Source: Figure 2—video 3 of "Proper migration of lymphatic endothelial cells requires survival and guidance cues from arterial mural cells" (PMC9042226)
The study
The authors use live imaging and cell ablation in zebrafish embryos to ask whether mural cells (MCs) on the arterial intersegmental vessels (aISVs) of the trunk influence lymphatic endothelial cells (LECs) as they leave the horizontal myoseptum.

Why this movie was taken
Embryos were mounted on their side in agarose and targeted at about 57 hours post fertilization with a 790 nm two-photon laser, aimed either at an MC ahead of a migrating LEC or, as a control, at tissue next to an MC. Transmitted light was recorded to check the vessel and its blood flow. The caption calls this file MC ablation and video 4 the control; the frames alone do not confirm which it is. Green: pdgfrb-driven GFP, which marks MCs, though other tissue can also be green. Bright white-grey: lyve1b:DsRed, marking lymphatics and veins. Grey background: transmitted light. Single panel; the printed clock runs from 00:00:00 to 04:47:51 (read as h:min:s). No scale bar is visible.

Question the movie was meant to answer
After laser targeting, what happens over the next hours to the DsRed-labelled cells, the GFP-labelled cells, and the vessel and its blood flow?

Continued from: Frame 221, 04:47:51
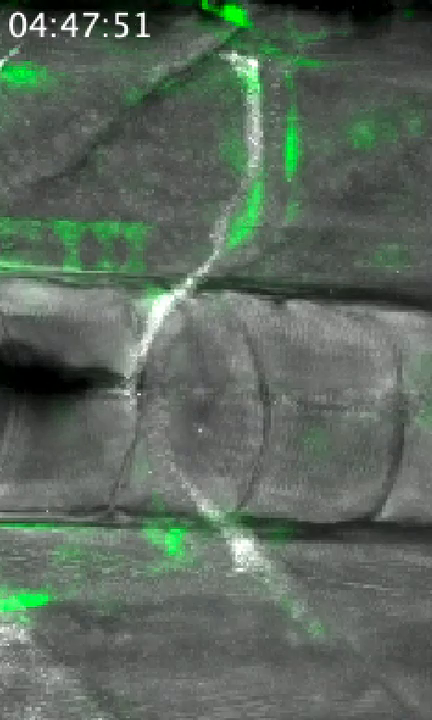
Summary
Lymphatic endothelial cells (LECs) leave the horizontal myoseptum and, in other zebrafish work, migrate along arteries (PMC11457512). Here an LEC starts with its bright body over the notochord and a faint leading process already past the lowest GFP-positive mural cell (MC). The front draws back and broadens until about 00:40, then climbs from about 01:00 as a thin process along the near side of the vessel. It reaches the upper MC by 01:19:24 and the top of the MC-covered stretch by about 02:58. The path then fills with DsRed: the part below the lowest MC thickens by 03:18:31, and the stretch above it brightens strongly from 03:48:17 to 04:18:04. The bridge between them thins at 03:18:31 to 03:28:26 and again near 04:18:04, but refills. By 04:47:51 the dorsal end has spread into a cap. The rear stays near the myoseptum, so this is elongation without clear rear release. One stretched cell or several in file remain possible.

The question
DsRed-labelled cells keep extending: the LEC process advances along the MC-bearing vessel to its dorsal end. GFP-labelled MCs beside the path persist, and none visibly fragments or disappears. The vessel keeps its course. Its lumen lies between the two GFP-positive strands, and its texture changes between scans more than muscle does, like the axial vessels below the notochord, without declining. Blood therefore probably keeps flowing, although ten-minute intervals give no speed. This is the outcome expected of a control. The same embryo appears, with matching thinning and refilling of the bridge, in Figure 2—video 1, labelled control ablation. Video 4, called the control, appears to show the embryo of Figure 2—video 2, labelled mural cell ablation, and its LEC makes little dorsal progress over the same hours. The labels of videos 3 and 4 are therefore probably swapped, though the target itself is not marked.

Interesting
1. The lowest MC's GFP roughly doubles from 00:00:00 to 04:47:51, but so does that of the MC on the far side of the vessel, which also lengthens dorsally. MCs may be maturing and accumulating reporter along the whole vessel, not responding to LEC contact alone. Confidence in the brightening is moderate, and in its cause low. A short-lived reporter, with and without LECs, would test it.

2. DsRed in the ventral strand gathers steadily into a clump just beyond the notochord's ventral edge, about doubling there. In the fluorescence-only movie it is an elongated cell with a thin tail to the myoseptum and a slowly descending tip, so a second LEC is probably heading ventrally. Confidence is moderate. Nuclear and vein-specific markers would confirm it.

3. The upper MC's lower edge draws back dorsally between about 01:00 and 02:00, as the LEC front arrives. The LEC may displace it, or it may move by itself. Confidence is low, because DsRed later overlaps it. Membrane-labelled MCs imaged in three dimensions would show which moves first.

